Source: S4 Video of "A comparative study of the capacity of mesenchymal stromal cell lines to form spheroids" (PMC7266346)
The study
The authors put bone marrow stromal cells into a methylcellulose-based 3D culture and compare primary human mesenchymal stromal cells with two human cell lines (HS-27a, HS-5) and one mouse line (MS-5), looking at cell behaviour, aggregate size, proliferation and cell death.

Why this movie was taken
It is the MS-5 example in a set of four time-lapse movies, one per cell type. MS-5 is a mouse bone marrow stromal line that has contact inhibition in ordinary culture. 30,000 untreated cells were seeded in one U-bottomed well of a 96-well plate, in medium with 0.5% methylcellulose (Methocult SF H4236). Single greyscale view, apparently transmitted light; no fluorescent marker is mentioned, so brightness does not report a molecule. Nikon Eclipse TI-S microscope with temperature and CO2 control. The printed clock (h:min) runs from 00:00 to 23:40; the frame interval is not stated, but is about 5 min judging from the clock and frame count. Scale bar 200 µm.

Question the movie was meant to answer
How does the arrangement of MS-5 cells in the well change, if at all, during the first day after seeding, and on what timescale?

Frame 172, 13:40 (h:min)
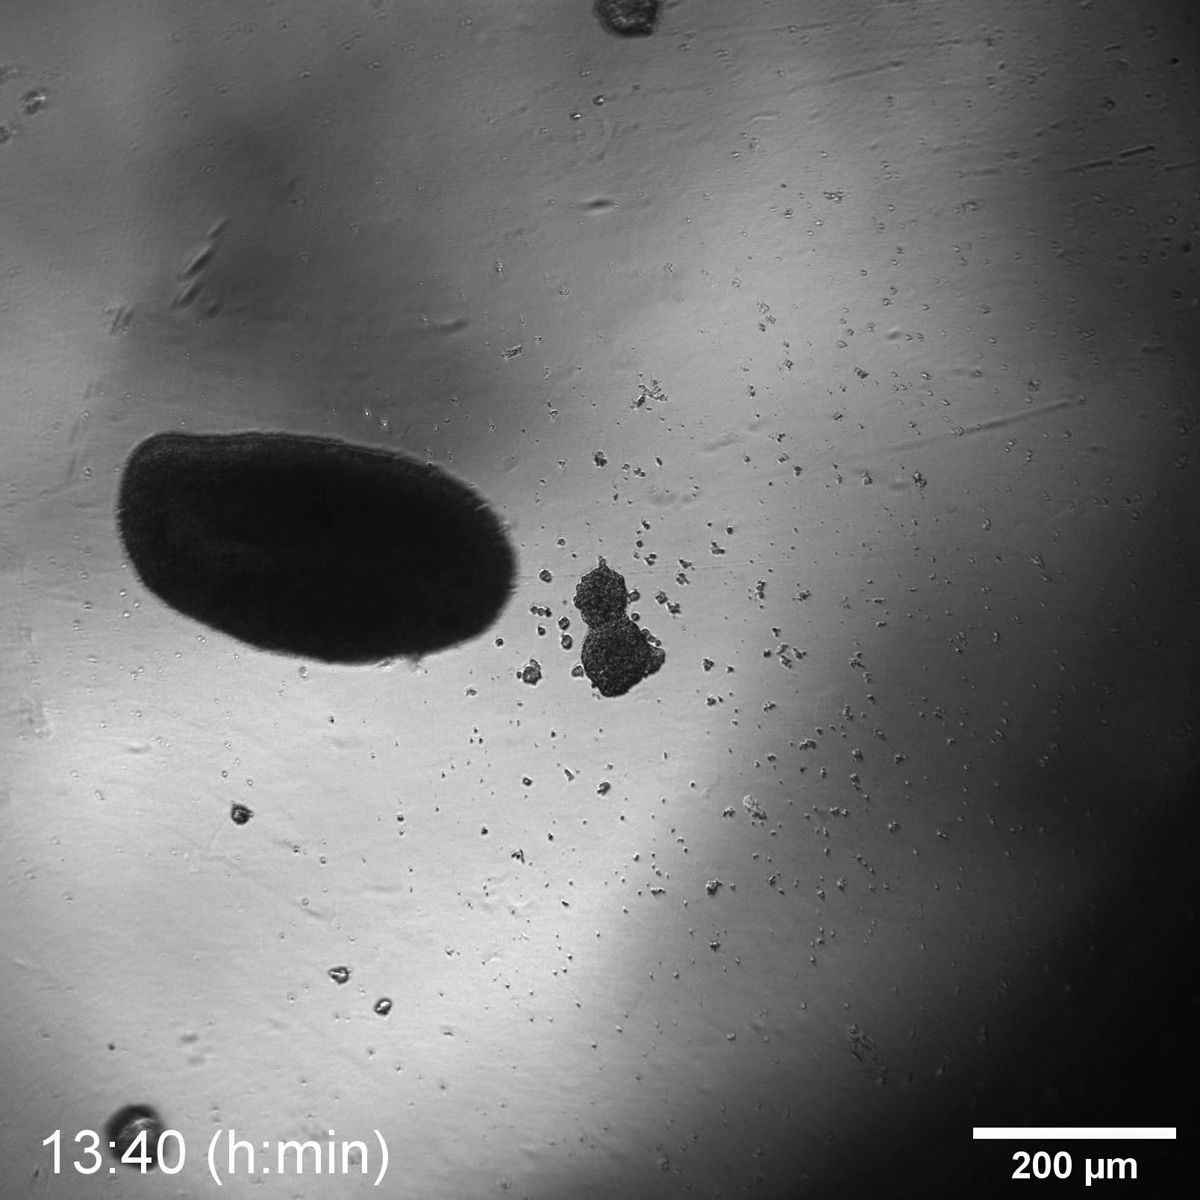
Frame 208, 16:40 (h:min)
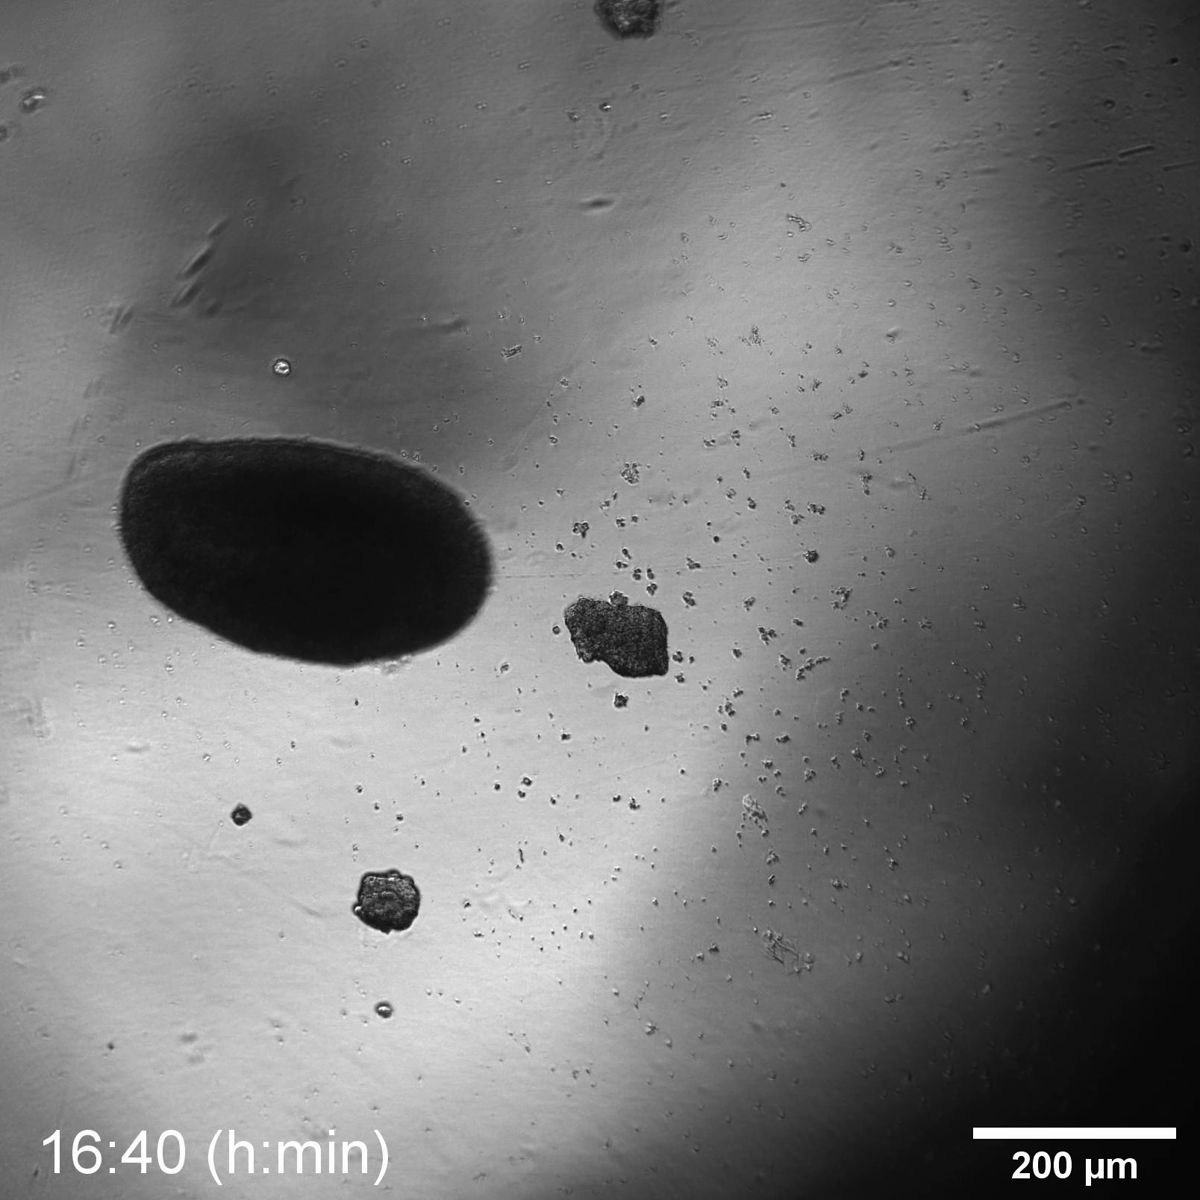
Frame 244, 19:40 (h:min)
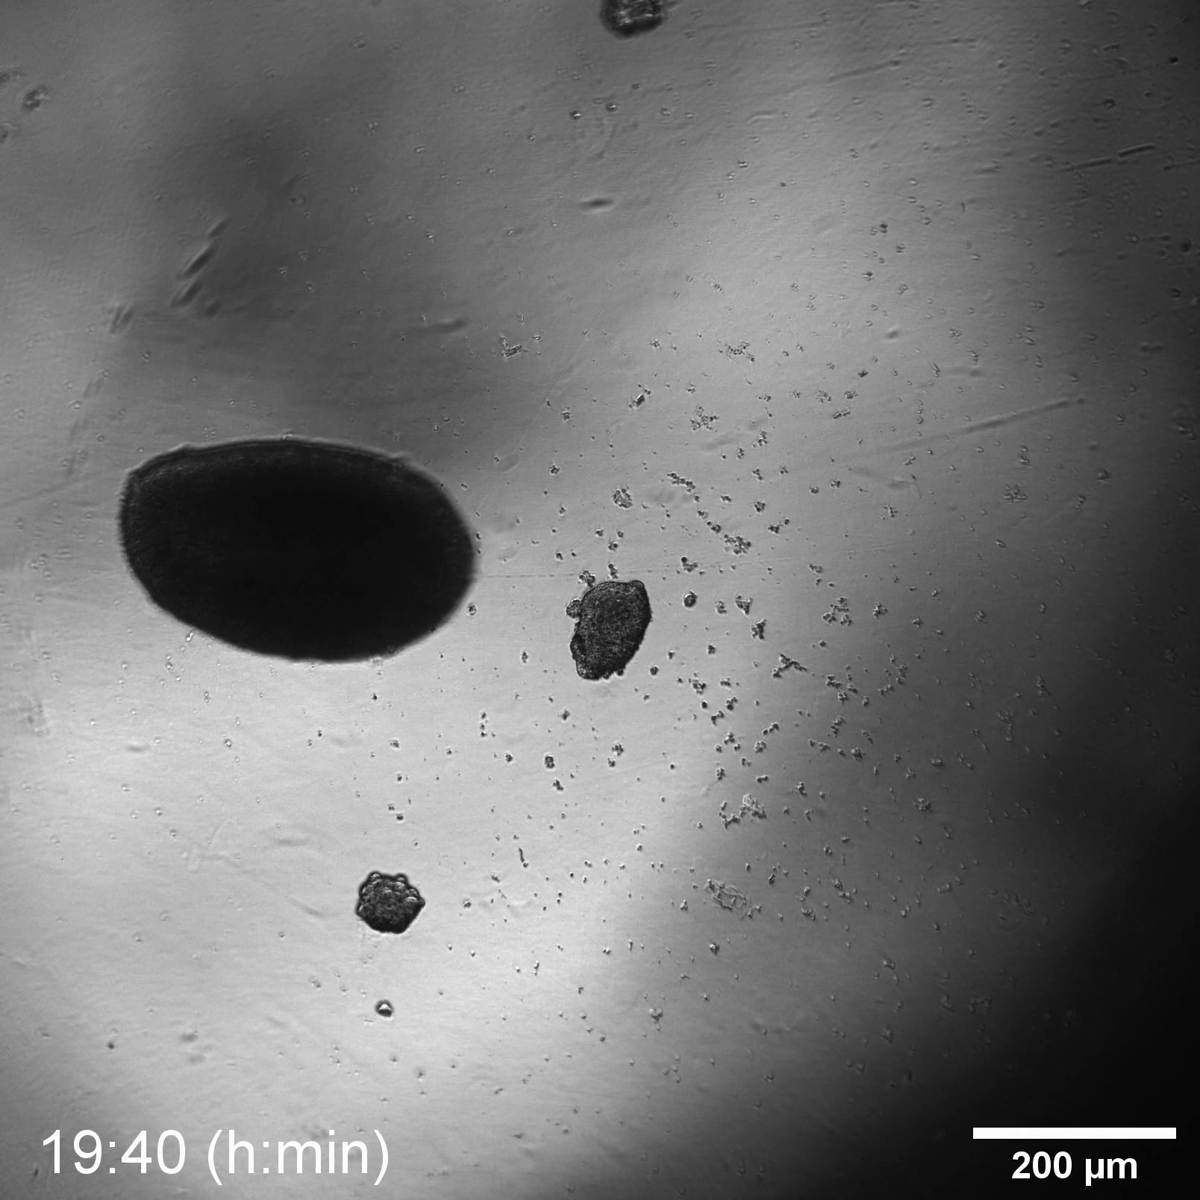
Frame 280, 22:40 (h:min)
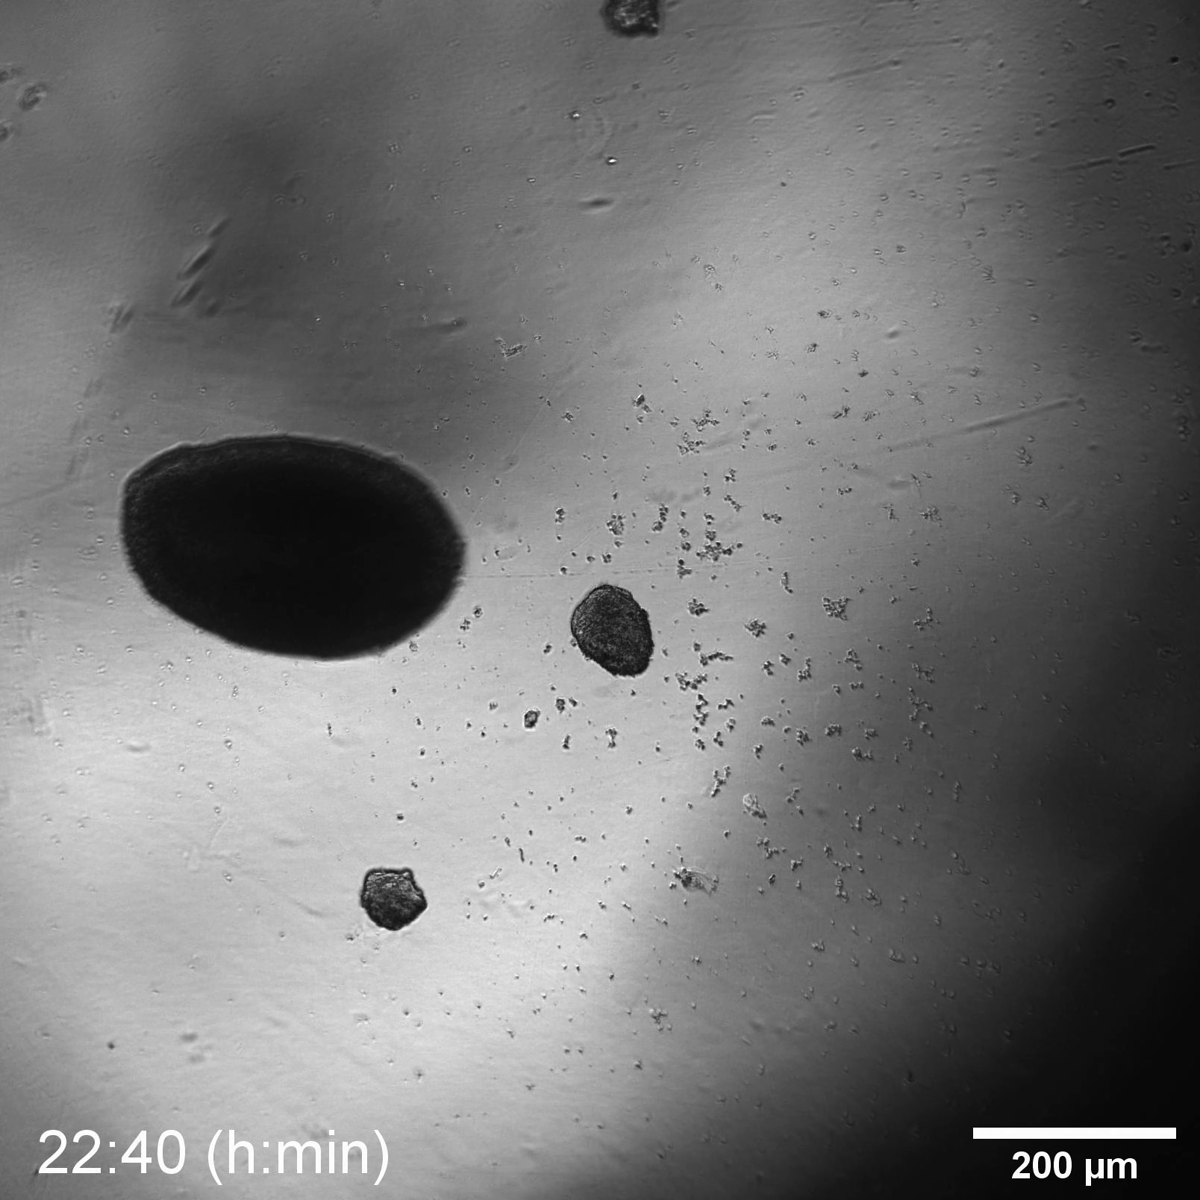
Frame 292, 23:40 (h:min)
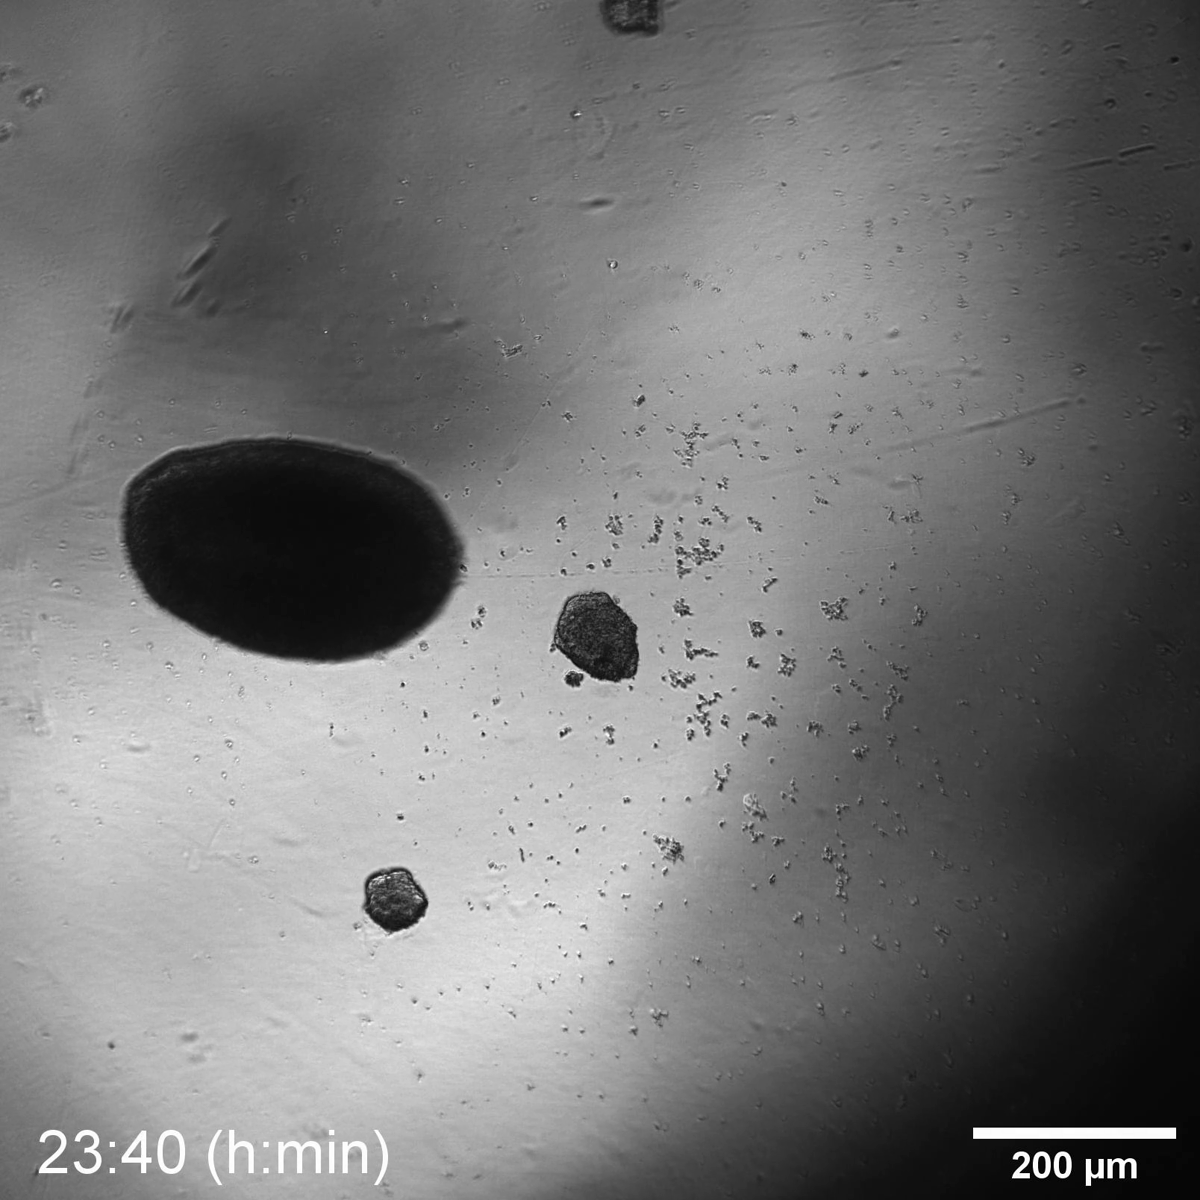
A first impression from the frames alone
The small aggregate turns mostly one way, roughly 180–200° in about 9–10 h. Seen: the notes report turns of about 50°, 80° and 55° as separate events. The contact sheets suggest that they add up. The long axis is near vertical at 13:40, leans upper-left by 14:10, is near horizontal by 17:30, runs lower-left to upper-right by 18:15, is near vertical again by 20:55 and leans upper-left by 22:15. The narrower lobe seems to go from top to left to lower-left, so the turning is counterclockwise in this view, with perhaps one small backward swing around 20:15. Known: some epithelial acini and spheroids rotate through coordinated cell crawling. Inference: stromal cells on the surface of this body may generate net torque against the floor or nearby debris. Off-centre docking of clumps, medium flow or settling could do the same. One body cannot show a handedness bias. I know of no description of this for MS-5, but I did not search for one.

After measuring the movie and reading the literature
Small stromal cell clump turns both ways
One small clump of mouse marrow stromal cells turned about 200 degrees one way over ten hours after joining a second clump, having earlier turned about 120 degrees the other way, so the turning is real but has no fixed direction and its cause was not tested.

What could not be tested comes first: nothing here identifies the cause. There is no inert bead, inhibitor or cell label, and the one contact test was negative.

The movement itself is real. In the MS-5 well a small side aggregate is joined by a second at about frame 160. From frame 164 to 292 the merged body turns counterclockwise by 199, 193 or 207 degrees by ellipse, outline and texture. The texture tracker recovers known synthetic turns within 4 degrees and reads zero as zero. Surface clumps ride round with the body, and stage drift is about 2 px or less.

The turn is uneven. About 110 degrees come in frames 200-236 and 60 in frames 254-280, with almost none between. Backward steps sum to 147 degrees. The bias is clear for blocks up to an hour and marginal for longer ones.

'Mostly one way' holds only for this epoch. In frames 121-159, before merging, the same small aggregate turned clockwise by about 119 degrees. That earlier bias is significant at 5-30 min blocks but not at 60 min. Fusion is not shown to be the switch: the clockwise turn had already stopped just before contact, a slight clockwise turn followed, and strong counterclockwise turning began some three hours later.

Large turning was seen in 1 of 4 reliably tracked small bodies. The third S4 aggregate turned only 15 to 23 degrees clockwise. Two primary-cell satellites in S1 turned by 56 degrees or less in opposite directions, and two more are undecided. The other two wells have no comparable body. I claim nothing about MS-5 cells in general.

Debris near the body circulates at under 0.1 degree per frame against 1.6 for the body, which disfavours bulk flow, although debris stuck to the floor could miss flow above. Unbalanced traction on floor, debris and joining clumps remains my best guess at about 50%. Against it, turning speed does not depend on how many clumps are near. Passive docking, flow, collective rotation and an unbiased random walk remain possible.

The source paper's text passages and the figures opened do not report turning. The nearest known work, fibroblast-microgel aggregates rotated by cell adhesion and contractility (PMC13248798), shows similar behaviour. What is left is a single bead-free example with both directions in one body. Beads, nuclear labels and a contractility inhibitor over many wells would decide the cause.

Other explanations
1) Passive settling, docking or push from sliding clumps, about 20%. For: lopsided body made at frame 160-161; some turn while a clump attaches at frames 176-184. Against: most turning at frames 200-236 and 254-280; no link to clump contact.
2) Medium flow, convection or jolts, about 12%. For: clumps slide into the field intermittently; floor debris may be stuck and so blind to flow above it. Against: little circulation of debris, negligible stage drift, nearly still third aggregate (which may itself be stuck down).
3) Sustained acinus-like collective rotation, about 10%. For: all hourly blocks after merger are net positive. Against: opposite direction earlier, stalls, backward swings, near-zero step autocorrelation.
4) Unbiased random turning that happened to add up, about 6%. For: near-zero autocorrelation; p rises to 0.03-0.05 for long blocks after merger and 0.25 for hourly blocks before it. Against: p of 0.006 or less for shorter blocks after merger.
5) Tracking or rounding artefact, about 2%. Against: three measures and synthetic controls agree.

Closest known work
PMC13248798 (opened, passages) is nearest: fibroblasts with gelatin microgels form aggregates in which cell adhesion and contractility drive translation and rotation, shown by the changing angle of a line joining two microgels; its model has a net moment, rotational noise and local oscillatory rotation. Same: small aggregates of adherent mesenchymal-type cells turn in the culture plane while gathering material. Differs: adhesive microgels on a flat untreated surface. What is left as new: a bead-free MS-5 body in methylcellulose turning clockwise, then counterclockwise, in one well.
PMC7787963 (opened, passages): fibroblast aggregation speed and compaction; no rotation in passages found.
Not opened, abstract openings only: PMC9943890 (rotating T84 epithelial colonies), PMC4686989 (model of coherent rotation of confined epithelial sheets), PMC9461702 (spheroid doublet fusion kinetics).

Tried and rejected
Fixed handedness: rejected, the same body turned both ways. Fusion resetting direction: withdrawn after the timing check in a check. Bulk flow as main cause: disfavoured, not excluded. Turning driven by clump contact: test negative. Main-spheroid tracks and S1 satellites in a check failed (segmentation took in background) and were discarded. S1 lower-right (nets +215, -41, +81°; the first wandered off the body) and S1 right (+52, -92, -141°; lost in the last run) are undecided. S1 lower-left also gave +32° in a check, where the seed sat off the body; discarded.

